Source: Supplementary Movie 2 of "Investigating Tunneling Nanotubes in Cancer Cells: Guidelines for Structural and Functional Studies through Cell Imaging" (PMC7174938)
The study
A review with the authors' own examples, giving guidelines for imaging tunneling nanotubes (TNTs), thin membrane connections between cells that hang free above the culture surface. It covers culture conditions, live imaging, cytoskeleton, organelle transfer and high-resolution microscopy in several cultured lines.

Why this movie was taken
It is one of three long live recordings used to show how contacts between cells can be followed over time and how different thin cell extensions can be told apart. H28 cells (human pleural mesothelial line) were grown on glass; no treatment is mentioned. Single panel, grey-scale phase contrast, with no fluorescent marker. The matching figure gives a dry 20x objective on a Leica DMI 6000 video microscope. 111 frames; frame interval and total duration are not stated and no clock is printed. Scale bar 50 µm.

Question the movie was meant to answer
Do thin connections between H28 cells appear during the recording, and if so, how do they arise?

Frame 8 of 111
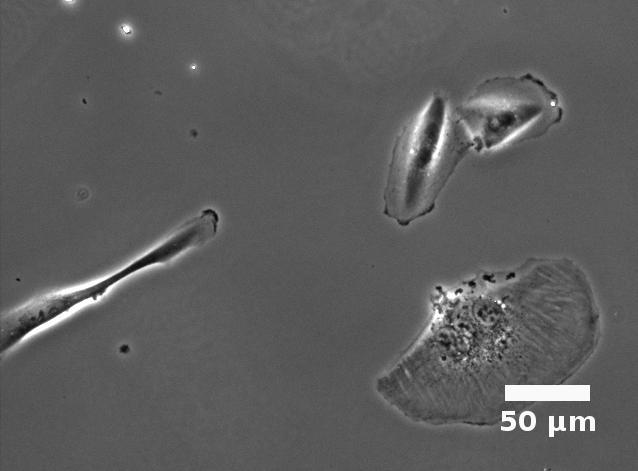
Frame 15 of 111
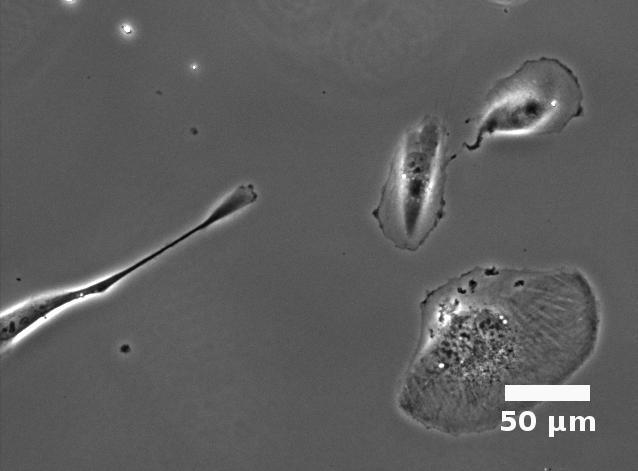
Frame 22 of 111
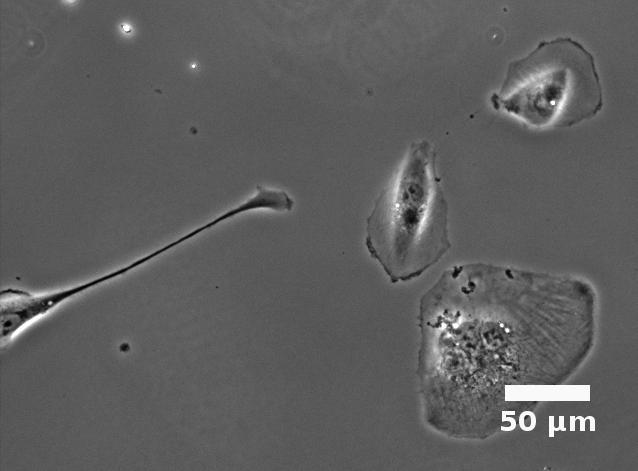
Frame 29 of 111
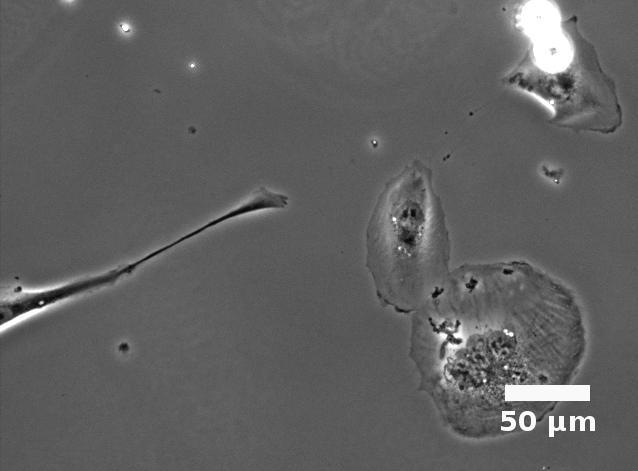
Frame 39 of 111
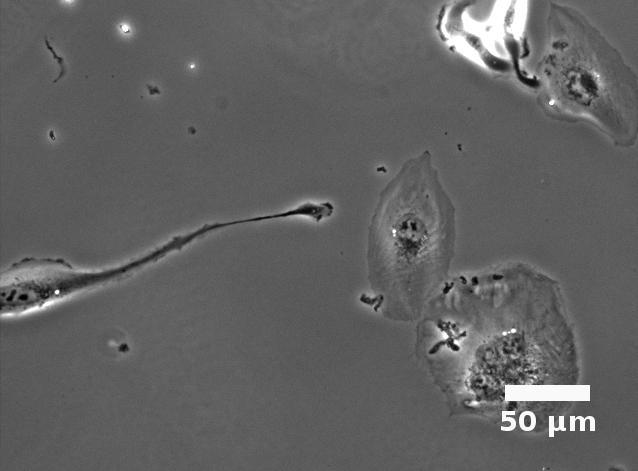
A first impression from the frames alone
A retreating cell appears to tow a fragment from its former partner, which springs back on release. Frames: after the first strand parts, the stub leaves the left-hand cell's flank, travels toward the right-hand cell, then slips back about 10 µm just as that cell's rear lets go. Two specks on the old line barely move. A hair-faint line is seen only part of the time. Inference: an ultrathin elastic tether outlived the visible break for tens of frames and carried force. If the stub came from the left-hand cell, this is removal of a cell fragment by a departing neighbour. It also means visible breakage in phase contrast can underestimate how long a connection lasts.

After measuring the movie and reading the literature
Bead between parting cells moves, then springs back
In one event, a tiny bead left on one cell after two cultured cells parted later moved 28 µm along a barely visible line toward the departing cell, slipped back 11 µm once that cell's tail retracted, and was later swept into its neighbour's outline; that the line pulled it is likely but not proven.

This is one bead between one pair of H28 cells. The test the claim most needs, whether the bead moves in step with the departing cell's rear, did not support it: the eye-read tail gives r=0.58 (nine steps, permutation p=0.065), automatic tail tracks give no or negative correlation. Force and ownership cannot be tested in unlabelled phase contrast.

What is seen is still distinctive. As the cells part, a dark bead from the strand stays on the left cell's spike. The first reader had it leave for the right cell at once; in fact it rides away with the left cell for frames 16-25, steps off the flank by 6.8 µm, and moves 28 µm on a straight path until frame 36. A faint line lies along that path: darker than all 300 empty-field averages over frames 29-36, and detected singly in 8 of 11 frames 26-36, against 1 of 10 frames before detachment and 0 of 6 measured after release. Averaged frames show it, and a second line from a nearby speck, reaching the right cell's rear. At about 5 min per frame (inferred from Figure 4) the line is detected 40-100 min after the visible break; for frames 16-23 its persistence is inferred.

Between 36 and 37 the right cell's tail is lost and the bead jumps back 6.2 µm along the same axis, settling after 11 µm. Bead-to-tail distance holds near 51-52 µm for frames 31-34, but varied from 53 to 64 µm earlier, and the bead gained about 8 µm on the tail. A link that shortens or slides fits as well as simple towing. Drifting debris is near at both sudden steps, so flow could be a trigger, and the rearward anchor that recoil requires was not seen. I put a mechanical link at about 70%.

The bead may be left-cell material, the right cell's own fibre bead, or a division remnant (compare Movie 3). At frames 68-71 the re-advancing left cell sweeps it into its outline; uptake and surface carriage cannot be told apart.

The paper arrows the gap as a nanotube up to 2 h, without mentioning bead, travel or recoil in the passages read. Nearest known work is beaded retraction fibres whose vesicles are engulfed and elastic nanotubes. What is left as new is one sequence, not repeated in 2 other movies, neither a fair test.

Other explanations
1. Medium flow moving a loosely held bead. For: debris near the bead at frames 25 and 37, the two sudden steps. Against: straight 10-frame path along a detected line, opposite steps on one axis. As whole explanation about 10%; as trigger of detachment or release 30-35%. An automatic debris count failed its positive control (zero even at 25 and 37) and is void.
2. Thread shortening or transport of the bead along a fixed thread, rather than towing by the moving tail. For: bead outruns the tail by 8 µm and steps do not match. Against: separation plateau; reversal at tail loss. About 20%.
3. The bead is the right cell's own trailing material (retraction-fibre bead). For: line leads to that cell. Against: it rode with the left cell for 10 frames. About 40%; concerns ownership, compatible with towing.
4. Division remnant between sisters. For: resembles Movie 3's daughters with knob and thread. Against: no division seen. About 20%; compatible with towing.
5. Drift or tracking artefact: under 1%.

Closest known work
Nearest opened: PMC11473597 (migrasome review, passages opened): retraction fibres carry beads, break, and detached migrasomes can be engulfed by other cells. Same: bead, thin fibre, later entry into a neighbour's outline. Different: here the bead rides on one cell, then moves toward the other and recoils. Next: PMC9551289 (passages opened): TNTs are elastic (79 pN/µm) and tend to break when cells part faster than 0.5 µm/min; no moving bead. PMC7174938 (passages opened): same recording, no towing or recoil. PMC13247071 (passages opened): label-free TNT snapping, thickness only. PMC4398973 (passages opened): tension and lamellar recoil at haemocyte separation. PMC11035862 (opened, word search gave no match). Abstract only: PMC7994562, PMC7525647 (midbody remnants engulfed or internalised by nearby cells), PMC6180646 (TNTs in H28), PMC7956485, PMC12294004 (trogocytosis). Left as new: one time-resolved sequence of detachment, travel along a line, and recoil at tail loss.

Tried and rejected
Step correlation of bead with tail: by eye not significant, absent or negative with automatic tip, knot and nucleus tracks. First ray test void: null field contained a cell. First automatic tip unstable after frame 27. Line before detachment: not detected in 9 of 10 frames. Line behind the bead: none. Debris count void. Drift rejected. Uptake track after frame 75 ignored; it jumps to other cell structures.

